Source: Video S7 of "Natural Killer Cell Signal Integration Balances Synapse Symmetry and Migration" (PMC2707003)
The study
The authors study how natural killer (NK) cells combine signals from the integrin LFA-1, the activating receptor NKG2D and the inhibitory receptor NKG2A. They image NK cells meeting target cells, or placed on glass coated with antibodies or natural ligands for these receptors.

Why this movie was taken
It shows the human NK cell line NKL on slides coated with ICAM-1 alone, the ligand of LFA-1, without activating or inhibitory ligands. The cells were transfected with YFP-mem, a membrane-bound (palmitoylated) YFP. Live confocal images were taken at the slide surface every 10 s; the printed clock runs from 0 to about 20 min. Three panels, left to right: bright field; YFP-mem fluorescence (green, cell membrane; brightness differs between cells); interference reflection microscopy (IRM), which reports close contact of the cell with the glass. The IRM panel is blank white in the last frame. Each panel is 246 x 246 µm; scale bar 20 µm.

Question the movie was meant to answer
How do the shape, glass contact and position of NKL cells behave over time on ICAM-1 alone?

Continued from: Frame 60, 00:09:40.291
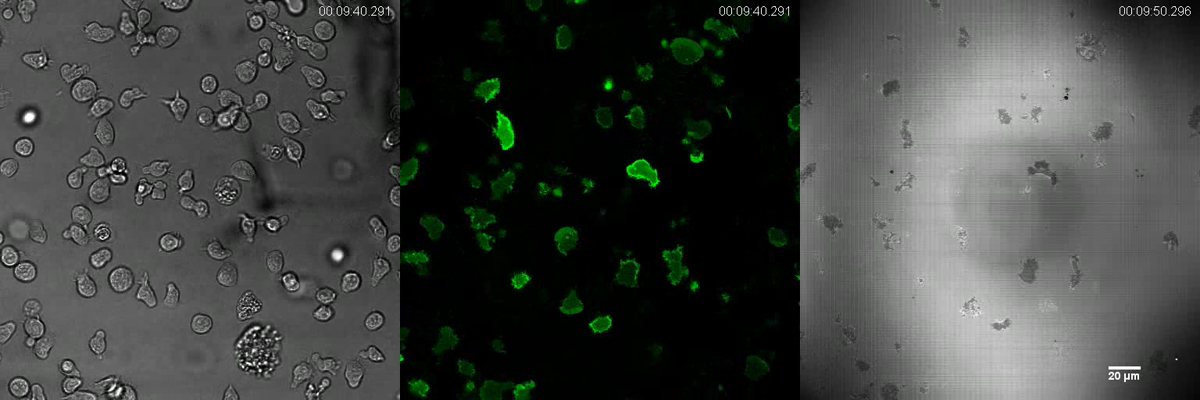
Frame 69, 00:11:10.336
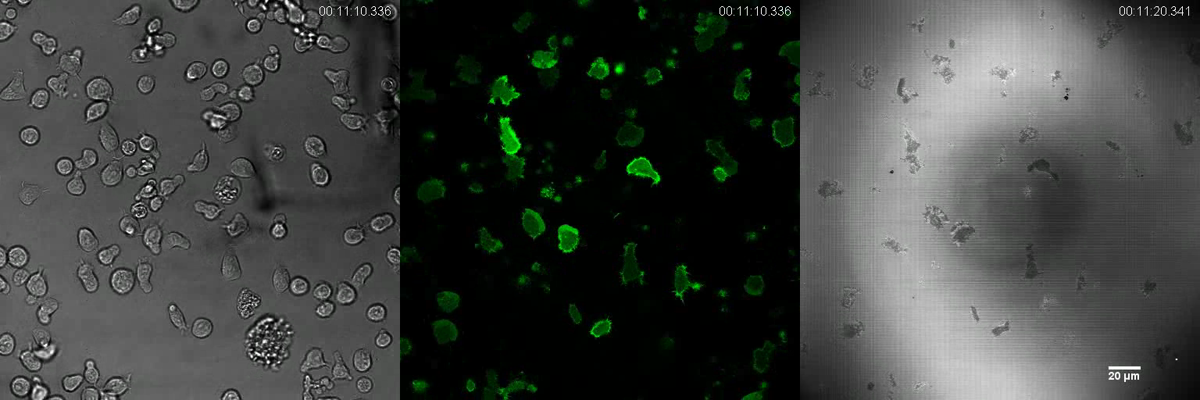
NKL cells still build and dismantle adhesions on ICAM-1 within about a minute. Below and left of centre, a newcomer appears by about 10:10. It spreads a YFP-mem patch over a footprint about 13 µm wide, then crawls roughly 17 µm toward another cell that covers a similar distance in the opposite direction. The pair end nearly touching, which flow cannot explain. Actin-driven fronts and rear release of LFA-1 bonds probably move both.

The dark contact at upper right enlarges to about 17 µm, glides about 12 µm, then becomes ragged and collapses to about 8 µm, so the adhesion noted there was not lasting. The fringed crawler below centre stops, and its contact shrinks to a strip about 10 µm long. Between them, one contact narrows and lengthens in place, while its right-hand neighbour fades to a remnant.

The central and two-lobed cells stay almost in place through this, so adhesion lifetime differs widely on the same ligand. The ragged cell above the bright left one drifts about 11 µm. The bright cell itself creeps about 6 µm, stretching to nearly 25 µm as a narrowing tail trails its broad end, so it moves slowly without losing its contact.

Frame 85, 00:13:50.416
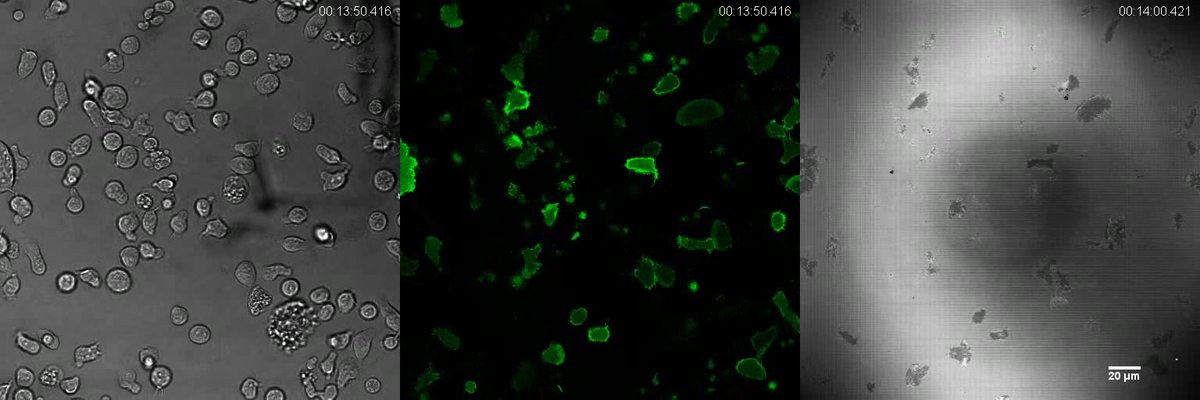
Long-lived adhesion on ICAM-1 also proves reversible, while NKL crawling remains fast. The bright left cell, which has held firm contact since the first minute while creeping only about 20 µm, loses roughly 40% of its bright YFP-mem contact area by about 12:10 and most of the rest by 13:50, probably as its LFA-1 bonds release from the periphery inward. One of the nearly touching pair collapses its contact almost in place.

A cell right of centre glides about 50 µm in 160 s and reaches the tapered contact below the central cell. The granular clump drifts about 17 µm broadly the opposite way, so this crawling is active. A large contact at upper right spreads from a small patch by 13:00, broadens to a smooth YFP-mem oval about 28 µm long and moves about 10 µm. At the left edge, the rim of another very large, bright contact appears from about 12:30.

The strip-shaped contact below centre shrinks to a remnant by 12:10, then refills to about 10 µm, so a cell can lose most close contact without leaving. The central cell stays, its footprint flattening into a bar as a neighbour temporarily settles against it.

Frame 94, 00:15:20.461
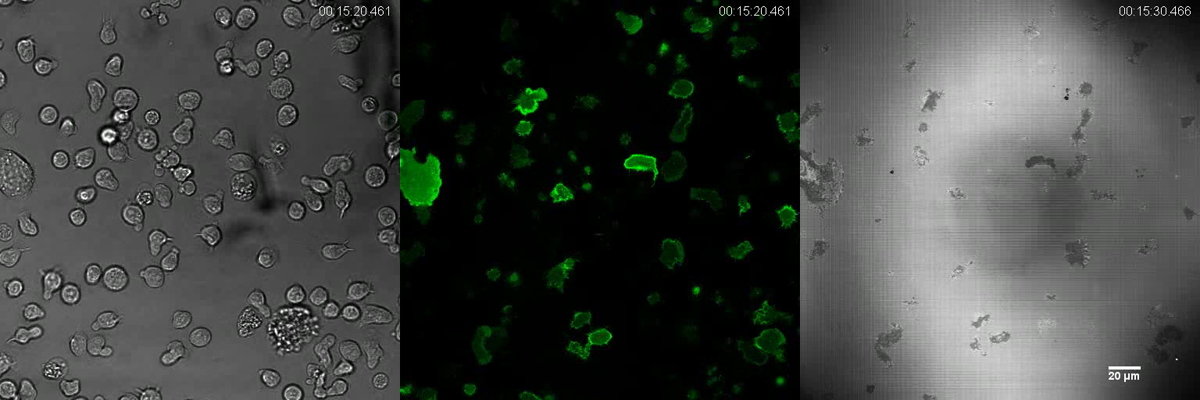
NKL cells keep switching between spreading, crawling and near-detachment on ICAM-1, usually within about a minute. Left of the central cell, one cell broadens its YFP-mem and IRM contact to about 18 µm within 20 s and keeps it broad until about 14:40. The contact then loses more than half its area to a ragged remnant by the end; the cell shifts about 13 µm in all, mostly while still spread, so it slows as contact fails, probably as actin support weakens and LFA-1 bonds release.

The two touching cells below the central cell separate. One moves about 18 µm up and away as its footprint fills to about 16 µm, while the other shifts the opposite way and dwindles to a spot. The granular clump barely moves, so this is active crawling. The smooth oval at upper right narrows to a strip about 24 µm long, so its wide spread was transient.

At the left edge, a body over 30 µm long moves further into view over a broad, mottled contact; it may be a giant, multinucleate cell. The central cell stays almost in place, its bar bending into an arch as its neighbour pulls away.

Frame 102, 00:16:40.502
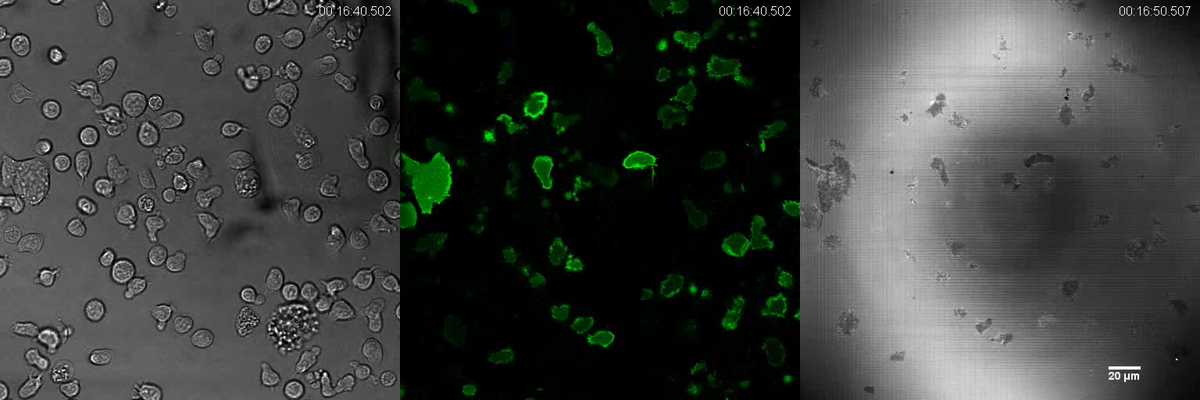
Collapse of a contact on ICAM-1 often leads into renewed crawling here rather than detachment. Left of the central cell, the ragged remnant thins further until about 16:00, then refills and lengthens to roughly 20 µm as the cell moves about 18 µm. Residual LFA-1 bonds probably let actin rebuild a front. A cell right of centre spreads to a round 17 µm footprint, contracts to about 11 µm within 20 s, then travels some 20 µm. The dim oval beside the central cell glides about 20 µm in a different direction, while the granular clump stays still, so these movements are active.

Broad spreading is brief: a large dim contact at upper right appears by 15:50 and is much reduced by 16:30, and the earlier strip also shortens.

The probable giant cell keeps its mottled contact, shifts several micrometres and becomes angular with spiky margins, perhaps from edge retraction between adhesions. The central cell's arch persists as a newcomer's contact advances about 15 µm toward it.

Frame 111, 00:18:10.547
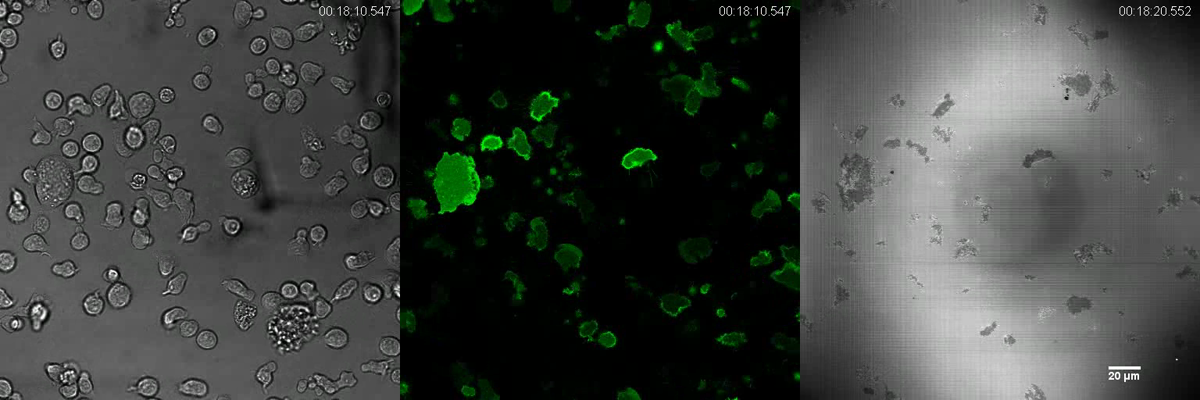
Even the probable giant cell crawls on ICAM-1, so large size and broad contact do not anchor it. Its body, YFP-mem patch and mottled IRM footprint advance together by about 16 µm in 90 s, while the granular clump stays put. Its spiky outline rounds up, so patchy LFA-1 adhesions probably turn over beneath it as actin carries the whole cell forward.

The newcomer approaching the central cell turns back, travelling about 25 µm away as its footprint lengthens and then shrinks; proximity did not lead to lasting association. To the right, another contact follows a curved path for about 20 µm and ends broad and branched, suggesting its protruding front was redirected.

Below, a dark footprint narrows briefly, then widens to about 15 µm while moving only 11 µm, so spreading can accompany slow crawling. A contact at upper right also fills in after moving. The central cell keeps its arch; the late IRM brightening prevents judging its tightness.

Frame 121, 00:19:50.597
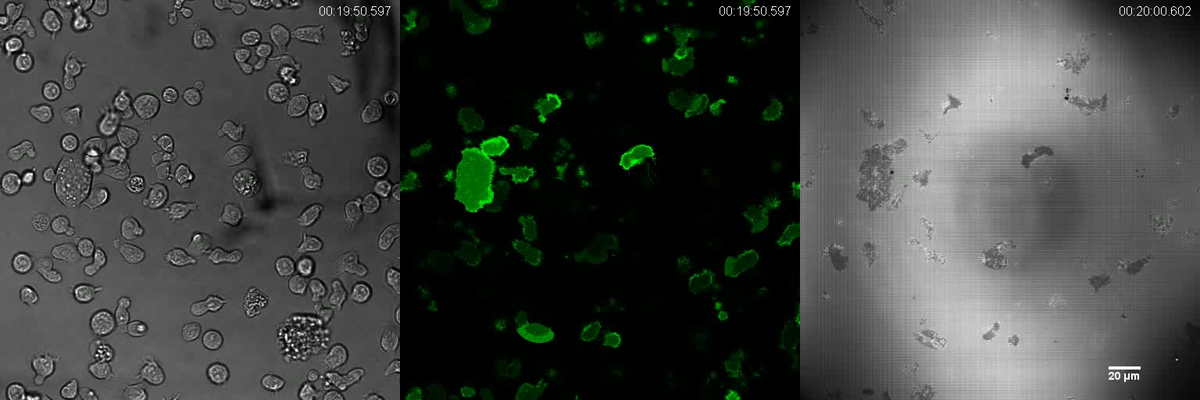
NKL cells are still crawling after nearly 20 min on ICAM-1, so LFA-1 engagement alone has not brought this population to a lasting, symmetric stop. Below and left of centre, small contact remnants draw closer together until about 19:10. They then give way within 20–30 s to a mottled footprint about 20 µm wide, and YFP-mem brightens into an oval there, probably as actin spreads membrane from residual LFA-1 bonds.

Below the central cell, two contacts converge from opposite sides. By 19:30 one footprint remains and widens to about 18 µm, though I cannot tell which cell made it. Left of them, another cell builds a dark contact from faint traces and travels about 20 µm, partly opposite to the giant cell, then thins it to pale remnants beside a neighbour that spreads.

The probable giant cell advances about 12 µm, narrows and meets its bright neighbour. The granular clump drifts about 8 µm partly in that direction, so some of the giant's shift may be passive.

The central cell keeps its arch, an exception to the prevailing turnover.

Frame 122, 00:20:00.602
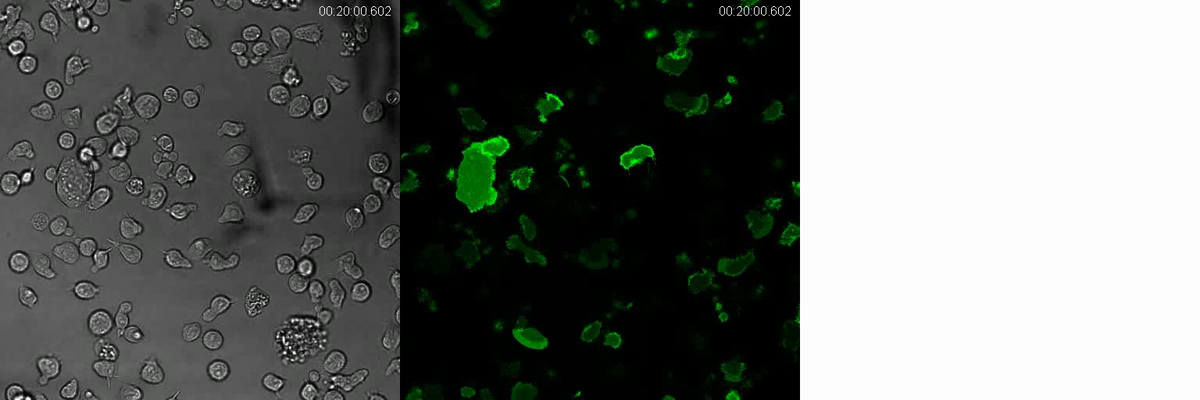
NKL cells end the movie as a mixed population on ICAM-1: many are still reshaping or crawling, and a few barely move. The bright oval cell below and left of centre shifts about 5 µm in 10 s with its YFP-mem contact intact. The granular clump creeps about 2 µm roughly the same way, so part of that could be passive. An elongated contact beside the giant cell shortens into a compact one, probably as its rear retracts. The giant cell hardly advances but pushes out a small lobe at its margin, so protrusion need not produce travel.

The central cell barely changes in YFP-mem. Its convex margin faces the way it has slowly crept, about 16 µm since the start, and fine YFP-mem threads, probably retraction fibres, trail behind, so it is a very slow crawler rather than a fixed one. The blank IRM panel is a missing image, not lost adhesion: the previous IRM image carries this moment's clock and shows its arch still in place.

Over 20 min, LFA-1 engagement alone mostly supported transient, asymmetric contacts and intermittent migration, although a few cells moved very little. The movie shows no LFA-1 or actin directly, so that mechanism remains inferred.

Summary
NKL cells settle on ICAM-1, attach presumably through LFA-1, and then repeatedly extend, move and dismantle their contacts. At 0:00 most are round with little close contact. By 0:40 some spread, and by 1:10–1:30 others crawl. At 2:40 one cell has covered about 22 µm in a minute with its YFP-mem and IRM footprints moving together. By 6:10 IRM footprints and total contact area have roughly doubled since 3:30. Contacts then fill, collapse and refill within about a minute; even the bright left cell's long-held contact shrinks and dims between 11:10 and 13:50. A probable giant cell edges in from 12:30 and crawls. Reshaping and crawling continue at 20:00.

No followed cell is truly anchored: the bright left cell creeps about 20 µm, and the central cell about 16 µm over 20 min with a convex front and trailing membrane threads, while fixed debris excludes stage drift. Suspended bodies reveal flow above the glass, but contacts move in all directions with almost no mean drift. Actin-driven protrusion and myosin-assisted release probably explain the cycle, but neither was imaged; in T cells on ICAM-1, calpain also helps release rear LFA-1 adhesions (PMC2994845).

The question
The movie answers fairly clearly: on ICAM-1 alone, NKL cells mostly form changeable, asymmetric contacts and migrate intermittently, and spreading rarely leads to a lasting, symmetric stop. Contacts that could be followed moved a median of about 5 µm per minute, and about 30% of one-minute stretches exceeded 10 µm. Frames 0:00–2:40 show attachment, spreading and the first crawling; 6:30 shows widespread irregular contacts; 13:50–20:00 shows that turnover and movement persist. The central cell is the main exception, moving about 1 µm/min or less while remodelling its footprint.

In the companion movie on ICAM-1 plus MICA (Video S8), contacts followed the same way moved a median of about 1 µm per minute, and 1–2% of stretches exceeded 10 µm, so an added NKG2D ligand goes with stopping. These are single fields, crowded contacts could not all be followed, slow movements may include passive drift, and uneven IRM background limits judgements of tightness. Without ICAM-1-free or LFA-1-blocked glass, dependence on LFA-1 is not shown.

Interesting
1. Collapsed contacts often refill (12:10–13:50, 15:20–16:40, 19:10–19:50). Remnants may keep clustered LFA-1 that seeds a new front. The refilling is fairly certain in some cells, but crowding obscures identity in others; the mechanism is a guess. Test: image labelled LFA-1 and talin with an actin reporter, and ask whether fronts restart at remnants.

2. Cells on the same ligand differ greatly in persistence, yet this is not explained by how dark their contacts look: slow cells and some fast ones share dark IRM footprints (2:40, 9:40), and across followed contacts darkness did not predict speed consistently. Bond turnover, rather than closeness of contact, may set speed; that is a guess. Test: track cells with background-corrected IRM and an activation-specific LFA-1 antibody that does not block adhesion.

3. A body over 30 µm long crawls with a broad, patchy contact (15:20–19:50), its leading edge advancing about 33 µm while a nearby granular clump drifts about 8 µm. If it is one multinucleate cell, it coordinates protrusion and release across a large area. Movement is probably mostly active; being a single cell is uncertain. Test: stain DNA and membrane, and track it alongside beads reporting flow.

